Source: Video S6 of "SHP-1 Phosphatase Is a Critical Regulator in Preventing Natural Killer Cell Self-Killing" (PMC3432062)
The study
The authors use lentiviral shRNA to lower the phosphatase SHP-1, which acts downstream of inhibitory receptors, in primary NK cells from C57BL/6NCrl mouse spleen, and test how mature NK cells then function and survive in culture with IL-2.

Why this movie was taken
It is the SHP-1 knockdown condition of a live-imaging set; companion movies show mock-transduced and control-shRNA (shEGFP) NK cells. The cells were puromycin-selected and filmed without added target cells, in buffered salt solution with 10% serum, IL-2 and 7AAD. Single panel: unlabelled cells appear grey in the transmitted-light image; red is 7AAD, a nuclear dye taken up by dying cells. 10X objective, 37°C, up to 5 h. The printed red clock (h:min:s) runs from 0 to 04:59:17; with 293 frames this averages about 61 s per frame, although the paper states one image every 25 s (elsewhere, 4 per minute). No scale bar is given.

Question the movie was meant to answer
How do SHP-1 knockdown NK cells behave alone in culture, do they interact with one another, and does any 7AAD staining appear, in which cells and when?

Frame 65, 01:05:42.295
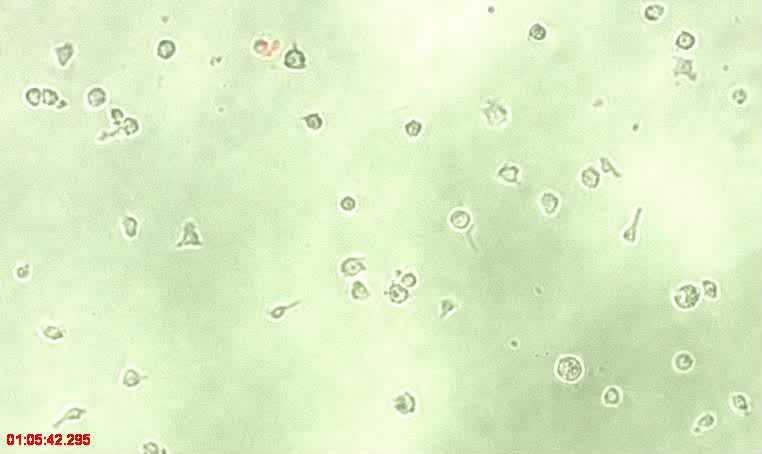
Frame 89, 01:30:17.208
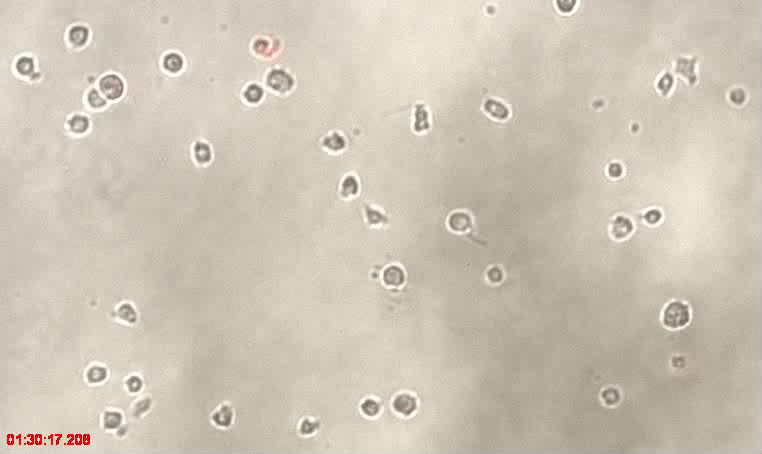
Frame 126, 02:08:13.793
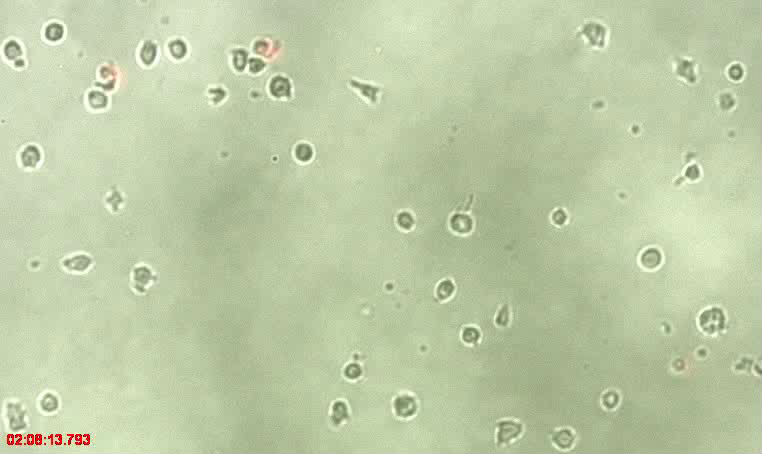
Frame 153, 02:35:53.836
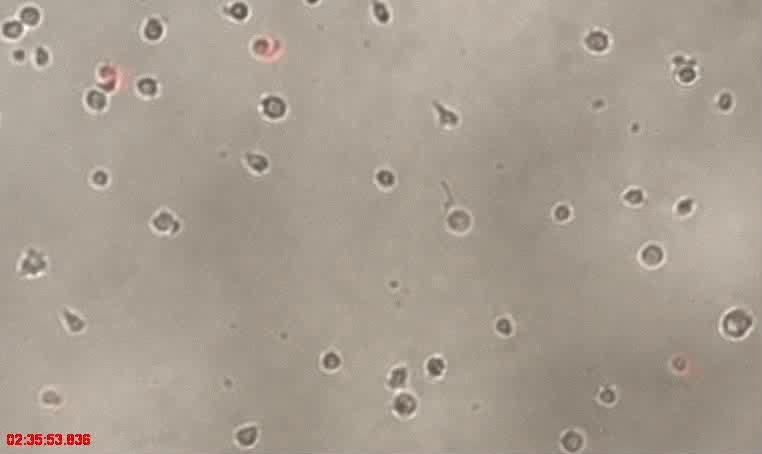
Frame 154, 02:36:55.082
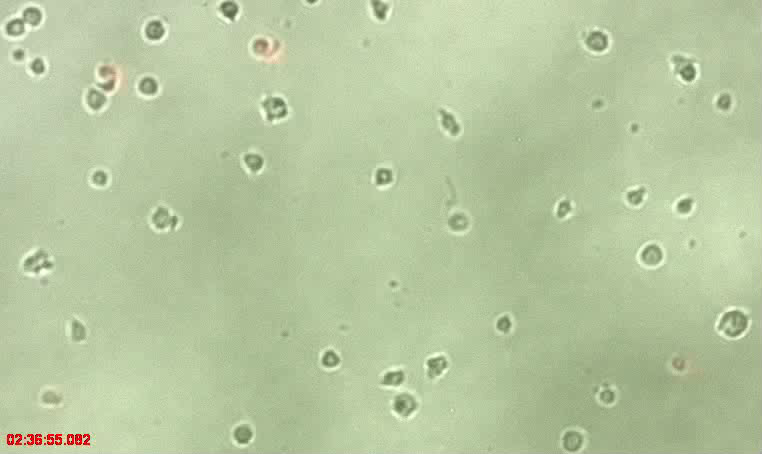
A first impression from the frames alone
Long process swings about half a turn around a sessile cell, lengthens, then stops moving as 7AAD enters. The sampled frames show a process below and to the lower right of the body from about frame 34 to 89. It then points right (92), upper right (101, 109), up (126 to 142) and upper left (151 to 159). From about frame 167 to the end it hardly changes direction. The swing is progressive and one-way while the body stays put. It ends around the time faint 7AAD appears (about 2:40), while the body pales and shrinks. The notes record the process but not its rotation. Inference: a uropod-like tail carried round by cortical rotation, a membrane tether dragged by a passing cell, or a streamer turned by slow chamber flow and later stuck down. Frame 117 does not show it clearly, so continuity is not certain.

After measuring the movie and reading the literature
Stray fibre snagged on a dying NK cell
The "long process" that turned around one sessile NK cell is most likely a loose fibre from the medium: it was absent for 25 frames, appeared whole on the cell within one frame, turned mainly in two episodes, and stopped after the cell had died.

One round NK cell near the field centre carries a long thin filament that changes direction by about half a turn before its body becomes 7AAD-positive. The first reader saw that correctly from still frames. What the sampled frames hid is how the filament got there.

What cannot be shown comes first. The filament's composition is unknown, its identity with a free filament seen one frame earlier is inferred, and the cause of turning is untested. This is one cell in one movie.

The cell has no filament in any of its first 25 frames. In frame 26 a 53 px filament lies tangent to it, with free ends above and below. One minute earlier a free filament lies about 110 px away. Its clear part is 52.5 px long, with equal width and similar contrast, and it is not seen there again. At least three unattached filaments occur in the movie. A cell-made uropod should grow from one base; this arrives whole.

The turn is not a steady rotation. The tip jitters around -50 degrees for 50 minutes, swings about 95 degrees in frames 88-99, drifts back slightly while shortening to a nub at 114-120, then re-emerges and creeps to about 133 degrees by frame 180. The arm outside the body lengthens from 18 to 29 px, always less than the length that arrived, so re-exposure suffices. The body collapses at frames 153-156, red rises from 163-165, and the filament turns about 20 degrees more before freezing. The stop therefore follows death only loosely.

Several measurements go against my reading or weaken it. The arm thickens and darkens over time, the lying filament is fainter and wider than the attached one, and the filament never leaves the remnant. Texture turns with the filament after collapse. Angle steps do not correlate with spot drift, but that test had no positive control. Contact can turn such objects: the lying filament is found turned by 55-60 degrees after one NK cell crosses it.

No persistent swinging filament was seen in sampled frames of four other movies; one shows a similar strand for one frame. The paper does not mention filaments in the parts read. NK nanotubes link two cells and so differ. I conclude this is most likely debris; transport by the cell surface remains possible but unproven.

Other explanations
(a) Cell-made uropod, filopod or membrane tether turned by the cell: about 0.13. FOR: moves mainly while the cell lives; arm lengthens and thickens; stays joined to the remnant. AGAINST: absent in 25 of 25 earlier frames; whole on first appearance; two free ends; a size-matched free filament one frame before. Not excluded: no membrane or actin label.
(b) Tether pulled by a passing cell: about 0.03. FOR: a neighbour touched or nearly touched the body in frames 20-25. AGAINST: it left to the upper left while the long end points to lower right; no cell is seen at the far end.
(c) Cause of turning, if a fibre. Chamber flow: angle steps do not correlate with mean small-spot drift (Spearman 0.04, p = 0.72, n = 80 steps), but that measure had no positive control, its matched spots include noise, and fast debris is lost at 61 s per frame, so it does not exclude flow. Cell-surface movement: turning ends within about 25 min of collapse, but n = 1 and a fibre settling on the glass would do the same. Whole-body rotation: interior texture shows about 4 deg end to end over frames 88-98 against about 95 deg for the filament, limited by a fixed highlight.
(d) Splice, compression or display artefact: about 0.01-0.02; visible through nearly all of 268 frames.

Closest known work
Nearest: PMC3480409 (opened, passages), NK membrane nanotubes, 20-200 nm wide links averaging about 3-12.5 um. Same: thin filament on an NK cell. Differs: they connect two cells; this one has two free ends and arrives whole.
PMC5299216 (opened, passages): a bead on the 3T3 lamellipodium moves at 46 nm/s with actin flow (51 nm/s). Same idea of a foreign object carried on a cell surface; differs in cell, object and geometry.
PMC12849310 (opened, passages): in detached Dictyostelium cells cortical actin flows but surface beads do not move, which speaks against simple dragging.
Left as new: only a single stray fibre on one NK cell, of unknown cause of turning; no paper on this was found in five searches.

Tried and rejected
Interior-texture rotation: synthetic rotations of 10, 20 and 40 deg recovered, but real correlation is low before frame 88 (cumulative -308 deg over 40-88 is unreliable), frames 121-153 give 10-34 deg in the filament's direction, and after collapse (155-175) body texture turns 26-36 deg with the filament's about 20 deg, so body and fibre may turn together then. Automatic free-filament search: 57 hits in the main movie, mostly the known filament and the attached one; 25, 15, 39 and 82 unreviewed hits in S4, S5, S7 and S2, so no rate is claimed. Small-spot drift: unvalidated. Processes in S7 are branching arms of a spread cell. Dark needle-like debris changes orientation in S2, noted but not a thin filament on a cell.

